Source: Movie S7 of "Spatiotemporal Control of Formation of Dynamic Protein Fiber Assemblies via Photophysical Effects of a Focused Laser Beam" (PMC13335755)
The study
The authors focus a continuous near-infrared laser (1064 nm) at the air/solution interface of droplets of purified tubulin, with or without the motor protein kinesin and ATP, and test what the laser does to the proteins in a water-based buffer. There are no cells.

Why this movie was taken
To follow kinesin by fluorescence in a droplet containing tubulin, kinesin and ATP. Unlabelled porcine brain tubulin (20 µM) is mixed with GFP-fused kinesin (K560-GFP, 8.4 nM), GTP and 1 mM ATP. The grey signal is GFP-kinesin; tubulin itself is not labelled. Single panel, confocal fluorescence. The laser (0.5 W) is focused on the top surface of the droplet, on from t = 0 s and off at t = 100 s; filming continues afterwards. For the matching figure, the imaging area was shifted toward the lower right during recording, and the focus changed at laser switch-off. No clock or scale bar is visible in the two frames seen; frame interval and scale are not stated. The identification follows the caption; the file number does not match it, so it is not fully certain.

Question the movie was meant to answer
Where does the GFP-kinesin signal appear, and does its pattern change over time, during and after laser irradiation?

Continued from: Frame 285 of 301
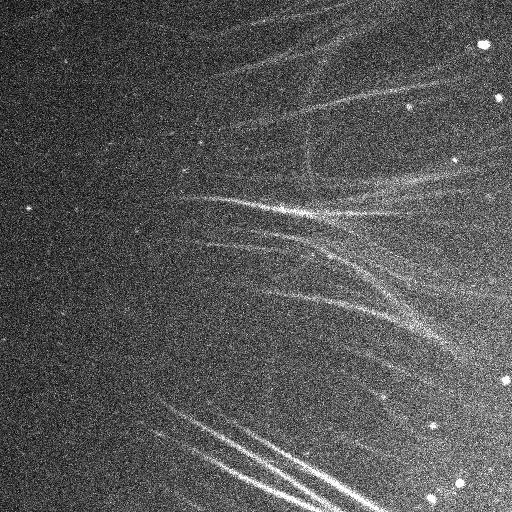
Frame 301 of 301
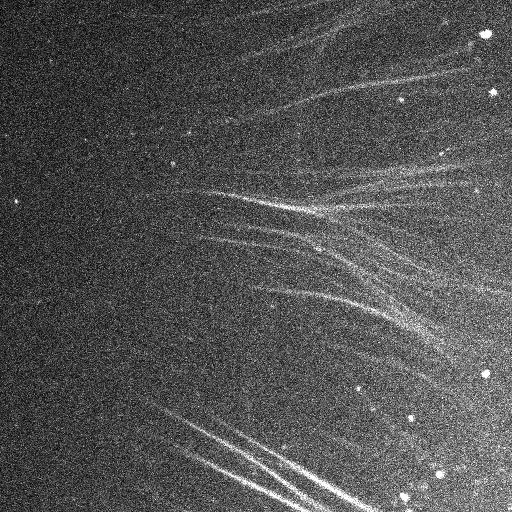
The kinesin-bearing filaments are still moving outward as the recording ends. Through about frame 298 free specks mostly drift sideways, while the thick bundle's inner end gradually retreats from the core side and its middle prong extends. The second filament from the top also starts farther out. Gliding by anchored motors explains these together, although dimming and tilt could trim inner ends.

The final shift toward the core is mostly field movement: specks, curved bundles and the crosswise filament move together, more strongly lower in the scan. The speck near the faint lower filaments nearly keeps pace with neighbouring clusters, so its earlier faster drift now says little about binding or flow.

The curved bundle's outer part looks looser, as if its strands are separating, but focus may contribute. From dispersed signal to focal cloud to moving radial array, kinesin's redistribution is clear. Neither the filaments' polarity nor the laser-off moment can be read here, so continued ATP-driven stepping remains an inference.

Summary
Kinesin-1 K560 binds microtubules and uses ATP to step toward plus ends; held in place, it pushes filaments minus end first. Here GFP-kinesin starts dispersed (frame 1), gathers at the presumed laser focus (frames 4–7) and forms a broad, saturated cloud (frame 20). When the signal drops and sharpens at frame 21, it marks streaks, most probably microtubule bundles, radiating around a core, and the outer fringe spreads outward through about frame 39. A curved rim (frame 32) and layered structure then appear, partly through focus changes. At frame 72 the imaging area shifts outward, leaving the core unseen. Bundles bend by frame 107 and gather through frame 154, their bends staying nearly fixed in the solution while inner ends retreat. Relative to free specks the bundles advance outward most clearly from frames 211 to 301, leaving small kinesin-bearing specks behind.

Flow and heating probably helped collect protein; optical force may also have contributed. Motor-driven sliding is the likeliest cause of later movement, but tilt, shortening and flow remain possible. Frame interval is unknown, so the 0–100 s laser period cannot be placed.

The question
The movie answers this partly. Kinesin signal appears first as a compact spot at the presumed focus (frames 4–7), then as a cloud (frame 20), and then on radial filaments around a core (visible from frame 21). The pattern clearly changes: the fringe moves outward (frames 21–39), and the filaments later bend, gather, fray and advance (frames 107–301). The filament array persists to the end, presumably after switch-off, but no clock identifies that moment; abrupt optical changes at frames 21, 32 and 53 are all candidates. Changes during and after irradiation therefore cannot be separated confidently, and filaments may already have formed beneath the saturated cloud. Saturation, brightness jumps, field shifts and refocusing prevent measurement of kinesin amounts, and unlabelled tubulin leaves filament identity inferred.

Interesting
1. Kinesin's early outward spread and the later filament advance may need opposite polarity: outward walking requires outward plus ends, whereas gliding outward on anchored kinesin requires outward minus ends. In frog egg extract, kinesin-1–GFP collects at the centre of asters whose plus ends point inward [PMC12516129]; here the zone around the core empties instead. Mixed polarity, antiparallel sliding or flow could resolve the conflict. Confidence in relative outward movement is moderate to high, in mechanism low. Polarity-marked, speckled microtubules, with AMP-PNP as a stepping block, would test it.

2. As filaments withdraw, a row of specks stays along one vacated path, and a speck that first travelled with its filament stops when the filament pulls past it (frames 240–284). These could be anchored motor clusters driving the gliding, or motors shed from shortening filaments. Confidence is moderate for the specks staying behind, low for anchoring. Two-colour imaging of tubulin and kinesin would distinguish these.

3. Bundles gather, buckle, straighten and fray (frames 107–259), although K560 lacks the tail that helps crosslink microtubules. Crowding or motors on aggregates may link them. Confidence is moderate for bending, low for true merging. Tubulin labelling, z-stacks and a no-kinesin control would help.

